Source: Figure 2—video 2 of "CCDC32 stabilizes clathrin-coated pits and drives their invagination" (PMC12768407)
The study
The authors use siRNA knockdown, live imaging, electron microscopy and biochemistry in human retinal pigment epithelial cells (ARPE-HPV) to ask what the poorly characterised protein CCDC32 does in clathrin-mediated endocytosis, the uptake route in which clathrin assembles into coated pits on the plasma membrane that become vesicles.

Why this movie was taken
It is the knockdown half of a pair; Figure 2—video 1 shows cells given control siRNA. The cells stably express eGFP-tagged clathrin light chain a (eGFP-CLCa), shown in greyscale, so bright spots are clathrin-coated structures. They were treated with CCDC32 siRNA (two rounds over 3 days). Live TIRF microscopy at 37 °C, penetration depth set to 80 nm, so only fluorescence near the bottom membrane is seen. Single panel, one channel. Images were taken at 1 frame/s for 7.5 min; playback is accelerated 25-fold, and the file appears to hold fewer distinct frames than were recorded. No clock or scale bar is visible in the frames supplied.

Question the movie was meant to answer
How do clathrin-coated structures look and behave over time in cells treated with CCDC32 siRNA, compared with control cells?

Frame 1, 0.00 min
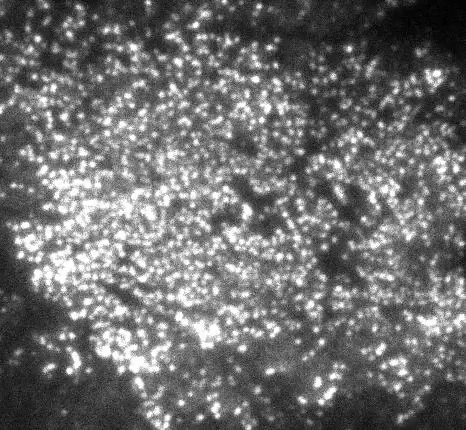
The ventral membranes of these knockdown cells are crowded with clathrin coats. In clathrin-mediated endocytosis generally, AP2 adaptors bind PI(4,5)P2 and cargo, then recruit clathrin triskelia. The coat grows and curves over tens of seconds, dynamin cuts the neck, and Hsc70 with auxilin strips the clathrin off. Many nascent coats fail and disassemble early. Other work ties CCDC32 to AP2, including as a chaperone in AP2 assembly, so its loss could affect how coats start, stabilise, bend or pinch off.

eGFP-CLCa reports clathrin within roughly 100 nm of the glass, so each spot is a coat on or just above the membrane, and the haze between spots is probably unassembled or out-of-focus clathrin. The many discrete spots show that coat assembly persists after knockdown, though residual CCDC32 could contribute. Their brightness varies, which fits coats of different size or age. Toward one cell margin they pack into bright, partly merged patches that could be large flat lattices or simply several pits closer than the optics resolve. Dark gaps are probably places where the membrane lifts off the glass or lacks coats.

A single frame cannot separate productive pits from stalled ones; that needs spot lifetimes, and the control movie for comparison.

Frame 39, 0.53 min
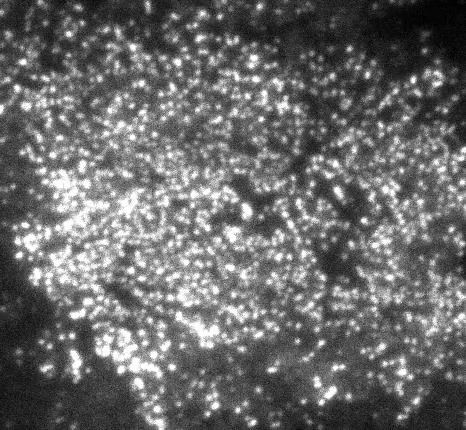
Most clathrin coats in these knockdown cells hold their place and their signal through this first half minute; only a minority turn over. About nine in ten of the bright sites present at the start stay occupied without a break. Among the losses, in the crowded region near the cell margin, a bright coat or tight group of coats holds for about 10 s, then fades within roughly 5 s, leaving a dimmer centre ringed by weaker coats. Near another edge, an isolated spot stays bright to about 0.35 min and then drops sharply. Such loss fits scission followed by uncoating, but also disassembly of a failed coat or movement out of the evanescent field; clathrin alone cannot say which.

The merged patches behave differently from one another. Several margin clusters and the bright structure beside the central gap persist for the full half minute, as long-lived lattices or stalled pits might, while another patch breaks up into dimmer spots, so it was probably a group of separate pits. Half a minute is within a normal pit lifetime, so persistence here does not yet show stalling.

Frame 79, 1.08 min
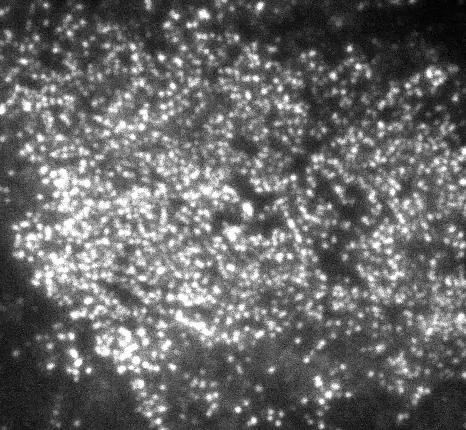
Most clathrin coats stay where they were, so the population keeps its density mainly because coats persist rather than because rapid losses are replaced; roughly nine in ten bright sites remain occupied throughout. The clearest change is in a long-lived patch near the lower margin of the cell: its broad, bright end shrinks in steps, with most of the loss after about 0.9 min, leaving a thin row. Its parts evidently lose clathrin independently, as expected of a cluster of pits, or of a flat lattice releasing pits or disassembling at one edge; in other cells, pits can bud from lattice edges. Between the dark gaps that separate the two coat-rich regions, a bright elongated coat dims by roughly a fifth between about 0.7 and 1.0 min but remains a distinct rod, so it loses part of its clathrin, or tilts slightly from the glass, without leaving.

The bright structure at the central gap and the ring-like margin cluster persist beyond a minute. This favours slow turnover there, but productive pits can also last this long, and a cluster can outlive its individual coats, so stalling remains unproven.

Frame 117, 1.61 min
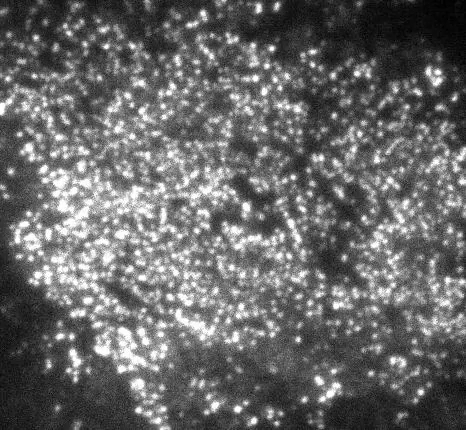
Some of the longest-lived clathrin assemblies now lose material, though none of those followed here vanishes, so the loss is partial. The bright structure at the central gap stays large until about 1.35 min, then shrinks and dims by roughly a fifth to a smaller spot by 1.61 min. The compact patch beside it loosens over the same period into separate, weaker spots. The ring-like margin cluster also dips between about 1.1 and 1.35 min, then partly recovers in the same place. Neighbouring coats stay bright, so general bleaching is an unlikely cause. Either several pits are leaving or uncoating one by one, or a lattice is disassembling piecemeal; the membrane tilting away from the glass beside the gap could also contribute.

Other assemblies turn over little: the short rod within the crowded region, the row along the right side of the gap and the thin row near the lower margin all remain. Their fixed, elongated shapes fit coats held at stable membrane sites, perhaps adhesions or ridges, or successive pits reusing one site. Whether knockdown lengthens their lifetimes still needs the control.

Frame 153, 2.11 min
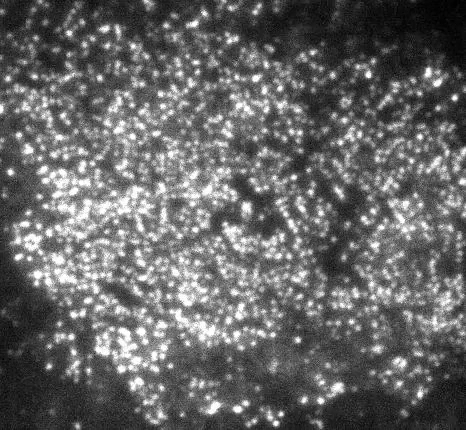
Clathrin coats are being lost and gained at different rates even within single assemblies. The row along the right side of the central gap stays bright until about 1.86 min. It then loses most of its lower part within about 5 to 10 s, leaving a shorter upper segment. This corrects my earlier description of the row as nearly static. Such a segmental loss suggests adjoining pits or lattice domains that leave or disassemble separately, although local lifting from the glass would look similar.

Assembly also continues: near the persistent short rod, a faint streak brightens into a second rod by about 1.94 min and remains. Clathrin is probably being added along a similarly constrained strip of membrane, or neighbouring pits are filling in.

The remnant beside the central gap stops shrinking and holds its signal, so its earlier loss was partial. The ring-like margin cluster also persists past two minutes. That strengthens the case for a slow-turnover population or repeatedly used sites, but does not tie either to CCDC32 loss.

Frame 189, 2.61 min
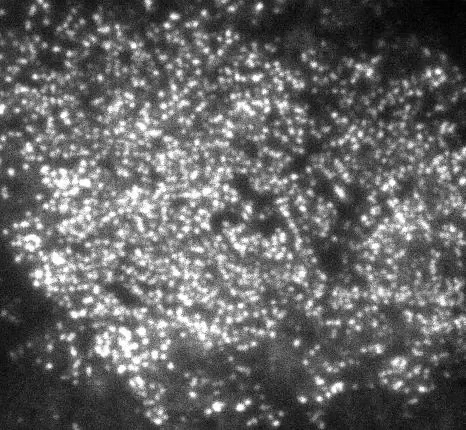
Clathrin refills coats and strips that had only partly emptied, so some long-lived shapes are probably persistent or reused membrane sites. Beside the central gap, the row that had shortened extends again as a thin chain by about 2.5 min. The elongated coat between the two coat-rich regions, which had dimmed without disappearing, has regained its full brightness by about 2.36 min after a gradual recovery. Because it stayed visible throughout, this is better read as clathrin being added back to a standing coat, or exchanged within it, than as a new coat on bare membrane; membrane settling back toward the glass would look the same.

Other assemblies lose clathrin. One of the paired rods thins within about 5 to 10 s and stays weak, so it was less stable than I suggested. The remnant at the central gap dims again, mainly after 2.44 min; its pause was temporary.

The margin cluster remains a ring with a clearer dark centre. It is several spot-widths across, too wide for one pit, so it is probably coats arranged around a clathrin-poor patch. Its persistence past 2.5 min is the best evidence here for slow turnover, though exchange of pits within it remains possible.

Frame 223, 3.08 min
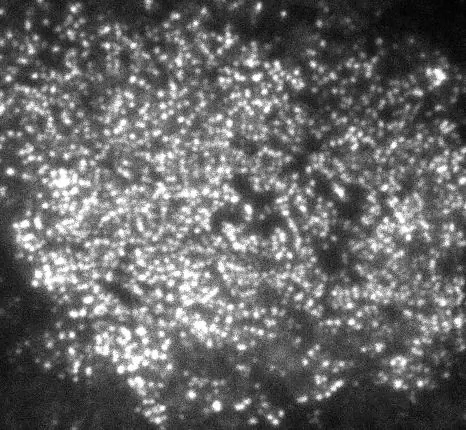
One of the longest-lived clathrin assemblies followed so far, the ring-like margin cluster, now comes apart. It is still a ring at 2.76 min, though its outline is uneven, and by 2.85 min it is a loose arc of separate spots. Focus softens briefly across the field then, but the ring stays lost after sharpness returns. Earlier I called its persistence the best evidence for slow turnover. It was long-lived but not arrested, and its break-up suggests several coats around a shared centre, some of which uncoated, pinched off or dispersed. A compact bright coat just below it had already faded by 2.69 min.

Clathrin gathers elsewhere: near the opposite upper margin, a loose group of spots becomes a bright, compact patch from about 2.93 min, through coat growth, new coats crowding in, or membrane settling closer to the glass.

The elongated coat between the dark gaps stays bright and unbroken. Changes such as the ring's are exceptions: about nine in ten bright sites keep their clathrin through this interval. Whether that is slower than normal still needs the control.

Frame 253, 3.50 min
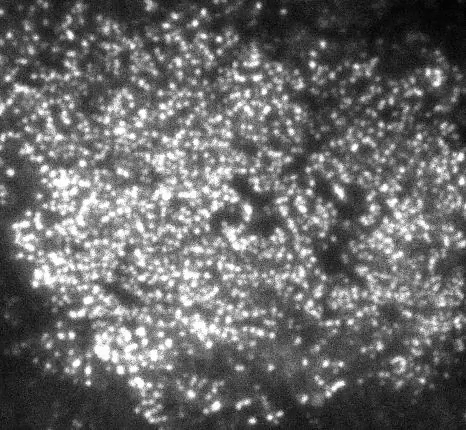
Clathrin continues to be redistributed within margin clusters rather than being locked into them. The patch that became compact near the upper margin loosens after about 3.15 min, passes through a ring-like arrangement, and is a smaller, weaker group by 3.50 min. Compaction and loss within about half a minute fit several pits briefly crowding one site better than a stable lattice, though membrane shifting relative to the glass could contribute.

Near the lower margin on the other side, neighbouring spots brighten and merge into a large, bright patch, mostly in the last 10 s or so. That is probably clathrin being added or new coats crowding in. Another lower cluster loses a bright outer coat while the rest resolves into a small ring, so its members also change independently.

The remnant at the central gap gains clathrin again and lengthens into a curved coat, and the elongated coat between the dark gaps stays bright, having been present since the first frame. Both sites are therefore held for well over three minutes, longer than a typical single pit, either as one persistent coat or by unbroken replacement; without the control neither can be called stalled by CCDC32 loss.

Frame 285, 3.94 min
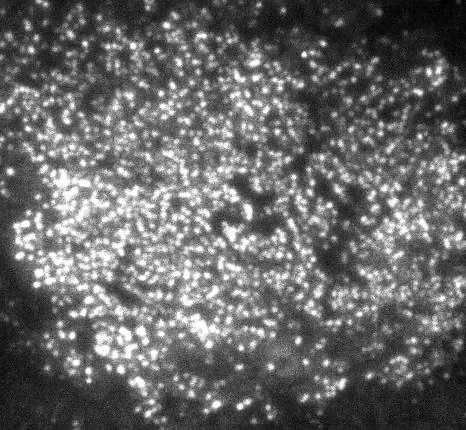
The elongated clathrin coat between the dark gaps loses one end but not the whole structure. It is bright to about 3.76 min, its far end then fades within about 10 s, and a bright spot remains at the near end at 3.94 min. Such end-wise loss fits two or more adjoining coats or lattice domains, one of which uncoats or leaves while its neighbour stays; local lifting of the membrane from the glass would look similar. The site itself has held clathrin since the start.

The large patch near the lower margin separates into spots around a dimmer centre, so much of its apparent merging was probably crowding of several coats. The short streak along the margin farther over also breaks into spots. The lower edge of the cell begins to draw back here, or to lift from the glass: the unassembled clathrin haze and the coats in its outermost strip fade together, so coat loss at this edge need not be endocytosis.

Within the crowded region, a bright streak beside a group of coats is gone by about 3.65 min, while nearby coats line up into a thin chain, clearest at 3.94 min. Assembly and loss therefore both continue, but these frames cannot show whether the losses produce vesicles.

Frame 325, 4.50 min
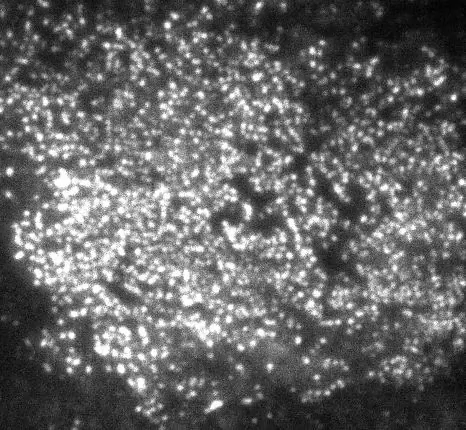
The cell draws in its lower edge, or peels it off the glass, and takes the outermost clathrin coats out of view. Haze and spots retreat together along the lower margin, by roughly two spot-widths in its middle stretch over this half minute, and the bright cluster farther along thins to a row of small spots between about 4.1 and 4.4 min. Loss that tracks the edge in this way is probably withdrawal of membrane rather than endocytosis.

Clathrin also fills thin strips of membrane farther in, which supports repeated coat assembly at favoured sites. The row along the right side of the central gap, only a weak chain at 3.94 min, strengthens from about 4.04 min and forms a nearly continuous line by 4.2 to 4.3 min, still present at 4.50 min. A second streak emerges within the crowded region and is distinct by about 4.32 min. Both could reflect pits lining up along a ridge or adhesion, or elongated lattices, though membrane settling toward the glass could also contribute.

At the lower margin, neighbouring spots join into a bright rod from about 4.2 min. The large lower patch remains a ring of separate coats. Near the other margin, a bright core persists as coats just below it rearrange. Assembly and loss thus continue, with no sign of a field-wide arrest, but most coats away from the edge simply stay.

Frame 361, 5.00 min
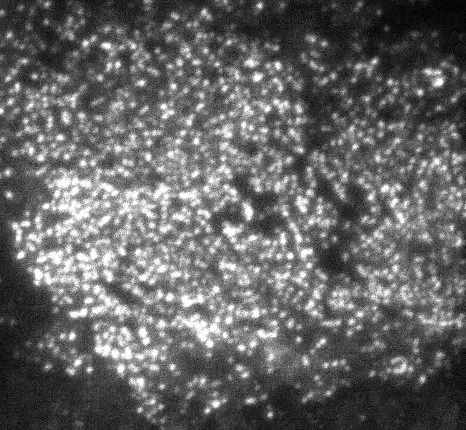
Compact clathrin assemblies at the cell margins again come apart while others form, so turnover remains local and two-way. The bright core near the margin of the crowded region, which persisted in the last interval, stays compact until about 4.67 min, then loosens and dims stepwise into a scatter of ordinary coats by 5.00 min. The rod at the lower margin holds until a similar time, then shrinks and resolves into a few spots. Gradual loss that leaves separate remnants fits neighbouring coats uncoating, pinching off or dispersing one by one, better than one large coat leaving as a unit.

Clathrin accumulates meanwhile near the opposite upper margin, where a modest group becomes a bright patch by about 4.75 min and remains. Lower on that side, loosely clustered coats settle into a small ring.

The row beside the central gap weakens early in the interval, mainly at its upper end between about 4.55 and 4.75 min, while its lower half holds its signal. Focus softens at times after 4.65 min, so small dips elsewhere should not be read as turnover. The curved coat within the gap persists, a candidate for slow turnover that still needs the control comparison.

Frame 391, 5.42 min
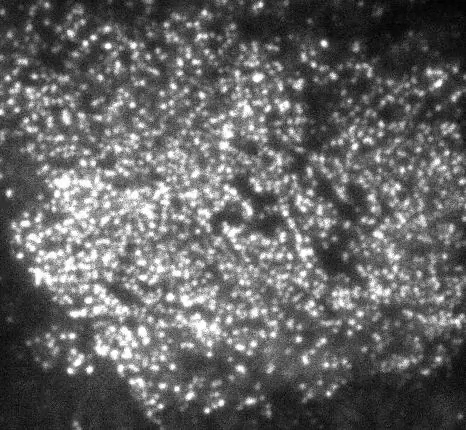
Clathrin keeps the strip beside the central gap occupied, but which part is filled shifts. Its upper end brightens again from about 5.2 min and its lower half stays bright, while a middle stretch dims, so the strip behaves like a line of coats that gain and lose clathrin separately along a constrained membrane site, such as a ridge or adhesion. A narrow chain of spots within the crowded region also looks sharper from about 5.21 min, but focus recovers then and the chain's signal does not rise, so this is not evidence of new assembly.

Other assemblies lose clathrin. The lower ring opens by about 5.14 to 5.21 min into a row of spots along the margin. Its coats may be exchanging individually, but the cell edge there is drawing inward or lifting, and the coats flatten against it, so movement of the edge probably contributes. The bright patch near the upper margin shrinks to a smaller, weaker remnant. The curved coat within the gap persists but thins, so even this slow-turnover candidate is not fixed. Coat density away from the edge stays similar overall, and the frames still cannot show which losses produce vesicles.

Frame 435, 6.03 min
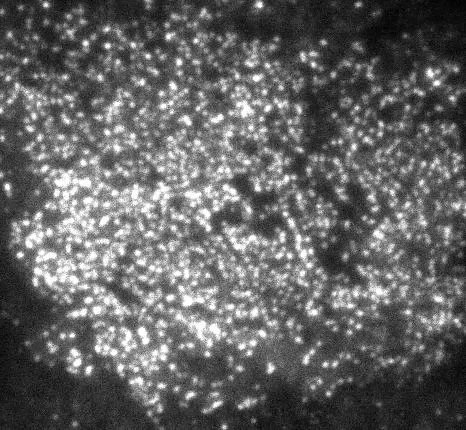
Clathrin coats exchange one by one within the crowded region, and the narrow chain there loses part of its length. It stays recognisable until about 5.93 min, then its lower part fades by 6.03 min, while the upper part and the bright coats at its upper end remain. It was probably a line of separate pits rather than one continuous lattice. An oblong coat higher in this region fades over roughly 5.6 to 5.8 min, though focus is soft for part of that time. A short elongated coat nearer the margin becomes distinct by about 5.72 min and lasts, so clathrin is still being added while neighbours lose it.

At the lower margin on the opposite side, the former ring loses most of its remaining signal by about 5.75 min as the cell edge beside it draws in or lifts, so its loss is not safely read as vesicle formation.

The row beside the central gap holds throughout, marking a strip where coats persist or are readily replaced. The curved coat within the gap dims only slightly and keeps its shape. Brief softening around 5.5 to 5.72 min prevents reading shorter brightness dips as turnover. Overall coat density away from the retreating edge is maintained.

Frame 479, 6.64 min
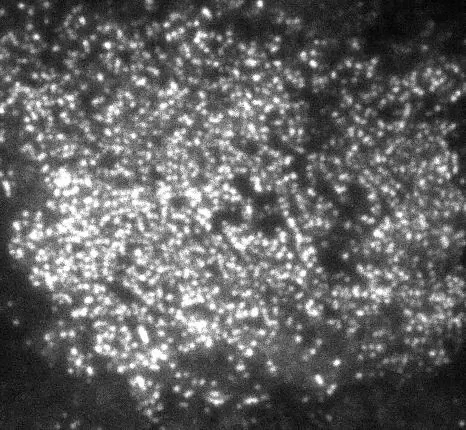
Clathrin coats are still being assembled and lost beside one another, with some elongated assemblies lasting well under a minute. The elongated coat nearer the margin of the crowded region, which I noted appearing by 5.72 min, loses its signal at about 6.3 to 6.4 min, roughly 40 s after it became distinct. Such a brief appearance fits a short-lived coat or two neighbouring pits, and argues against every elongated shape being a stable lattice. A rod just above it stays bright to about 6.55 min and only then weakens.

Old coats also lose clathrin: the curved coat within the central gap dims abruptly at about 6.05 to 6.2 min and remains as a fainter structure. Near the retreating lower edge, coats move as well as change brightness. Two neighbouring spots come together into one bright rod by about 6.4 min, and another spot slides inward along the edge by a few spot-widths, so here disappearance from one place need not mean uncoating.

Clathrin gathers elsewhere. At the left-hand cell margin, a loose ring of coats fills into a compact patch by 6.64 min. Added clathrin, crowding or closer membrane contact could explain this. The row beside the central gap endures. None of this separates vesicle formation from abortive disassembly.

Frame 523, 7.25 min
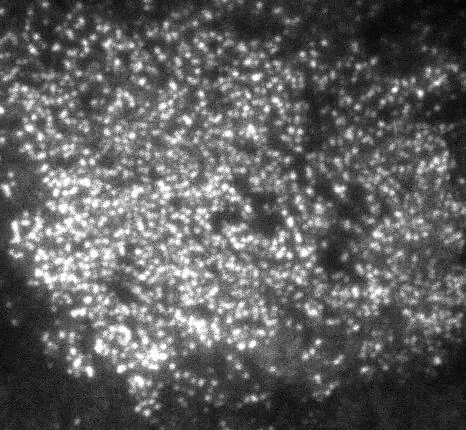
Clathrin assemblies at the cell margin again prove temporary. The compact patch that had just filled in at the left-hand margin holds to about 6.74 min, loosens by 6.85 min and is a group of separate coats by 6.94 min. It was therefore probably several crowded pits rather than one stable lattice. The bright rod toward the lower margin shortens and dims over the same 10 to 15 s and is gone by about 6.94 min, whether by uncoating after scission, disassembly or lifting from the glass.

Coats also gather nearby: spots at the outermost left edge line up into a short rod by about 6.94 min that lasts, an arch of coats becomes distinct in the upper part of the cell by about 7.04 to 7.15 min, and coats near the lost rod form a brighter ring. The row beside the central gap breaks into fewer, separate spots at the end.

These are the conspicuous exceptions: about nine in ten bright sites keep their clathrin through this interval. Near the end of the recording coats remain dense, so knockdown has not arrested turnover altogether, but it is infrequent; whether that is a defect must be judged against control.

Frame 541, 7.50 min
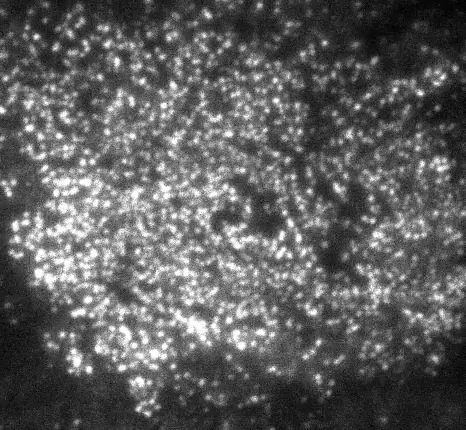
Clathrin coats are still exchanging locally as the recording ends. The ring near the lower margin loses its bright, continuous arc after about 7.29 min and becomes a weaker ring of separate spots. The bright patch beside it holds until about 7.38 min, then breaks into a few coats by 7.50 min, as expected if crowded pits lose clathrin individually. A short streak within the crowded region fades from about 7.42 min, while a group of coats farther along the lower margin brightens. The row beside the central gap remains as a chain of spots, and a large patch near the lower margin barely changes.

Over 7.5 min, these knockdown cells keep coat density broadly stable away from a lower edge that draws back or lifts by several spot-widths on one side. The stability comes mostly from persistence: about a third of the bright sites present at the start are still occupied at the end without a detectable break. Assembly and loss continue, so neither is abolished. An unbroken signal may be one stalled or flat coat, or successive pits at one site, and clathrin alone cannot tell vesicle release from abortive disassembly. Slow turnover of this kind would fit a defect in maturation, but attributing it to CCDC32 requires the control.

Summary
Clathrin-mediated endocytosis normally begins when AP2 adaptors gather clathrin on the plasma membrane. The coat grows and curves, dynamin cuts the vesicle free, and uncoating recycles the clathrin; many coats fail early. CCDC32 is known from other work as a chaperone that helps complete AP2 assembly after AAGAB (PMC12429027). In these CCDC32-siRNA cells, eGFP-CLCa shows a densely coated ventral membrane throughout, and its main feature is persistence. In each half minute about nine in ten bright sites keep their clathrin, and about a third of those present at 0.00 min are still occupied, without a detectable break, at 7.50 min.

Turnover continues on top of this. The ring-like margin cluster persists beyond 2.6 min, then breaks up by 2.85 min; a compact patch at the left-hand margin comes apart by 6.94 min. Many assemblies change only in part: the elongated coat between the dark gaps dims by 1.35 min, recovers by 2.36 min and loses one end near 3.85 min, but never disappears. The row beside the central gap empties and refills segment by segment. Meanwhile the lower edge of the cell retracts or lifts by about seven spot-widths on one side, removing coats from view without necessarily internalising them.

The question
Compared with the control movie, coats in this knockdown movie are brighter, more crowded and slower to change. Over one minute, about a quarter of bright knockdown coats fall below 40% of their starting brightness, against somewhat more than half in control. About 14% of the coats seen a minute later are newly arisen, against about 48%. About 36% of bright sites stay occupied for the whole movie, against about 11%. Crowding does not explain this: isolated knockdown coats behave the same, and overlaying mirrored copies of the control movie to crowd it leaves its turnover high. The recording keeps every one-second frame, so sampling does not hide it either.

The movies therefore support slowed coat turnover after CCDC32 siRNA, as expected if many coats assemble but mature or leave slowly. They do not prove it. Each condition is one field, expression differs, and the control loses overall signal faster (about 40% against 15%), for which the comparison was corrected. Clathrin alone cannot separate a stalled pit, a flat lattice and unbroken replacement at one site, or scission from abortive disassembly. Tracked lifetimes across many cells, with cargo uptake and electron microscopy, are needed.

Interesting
1. Long-lived sites include small single spots as well as margin clusters, and they last through the movie beside coats that vanish within a minute. I am fairly sure of the persistence and uncertain of the structure. Photobleaching recovery of clathrin, together with dynamin or auxilin imaging, would show whether one coat stays or pits replace one another.

2. Coats occupy the same narrow strips, especially beside the central gap, where a segment empties near 1.9 min and another stretch refills near 4.2 min. Adhesions, membrane ridges or cytoskeleton might hold them. The recurrence is fairly certain, its cause is not. Imaging with a membrane dye and paxillin or actin, in both conditions, would test this.

3. The lower edge draws in progressively, with a clear step between about 3.5 and 4.5 min, and some edge coats slide or merge as it moves (6.3 to 6.7 min). That the clathrin footprint shrinks is clear; whether the edge retracts or peels from the glass is not. A membrane marker with simultaneous TIRF and epifluorescence would decide.

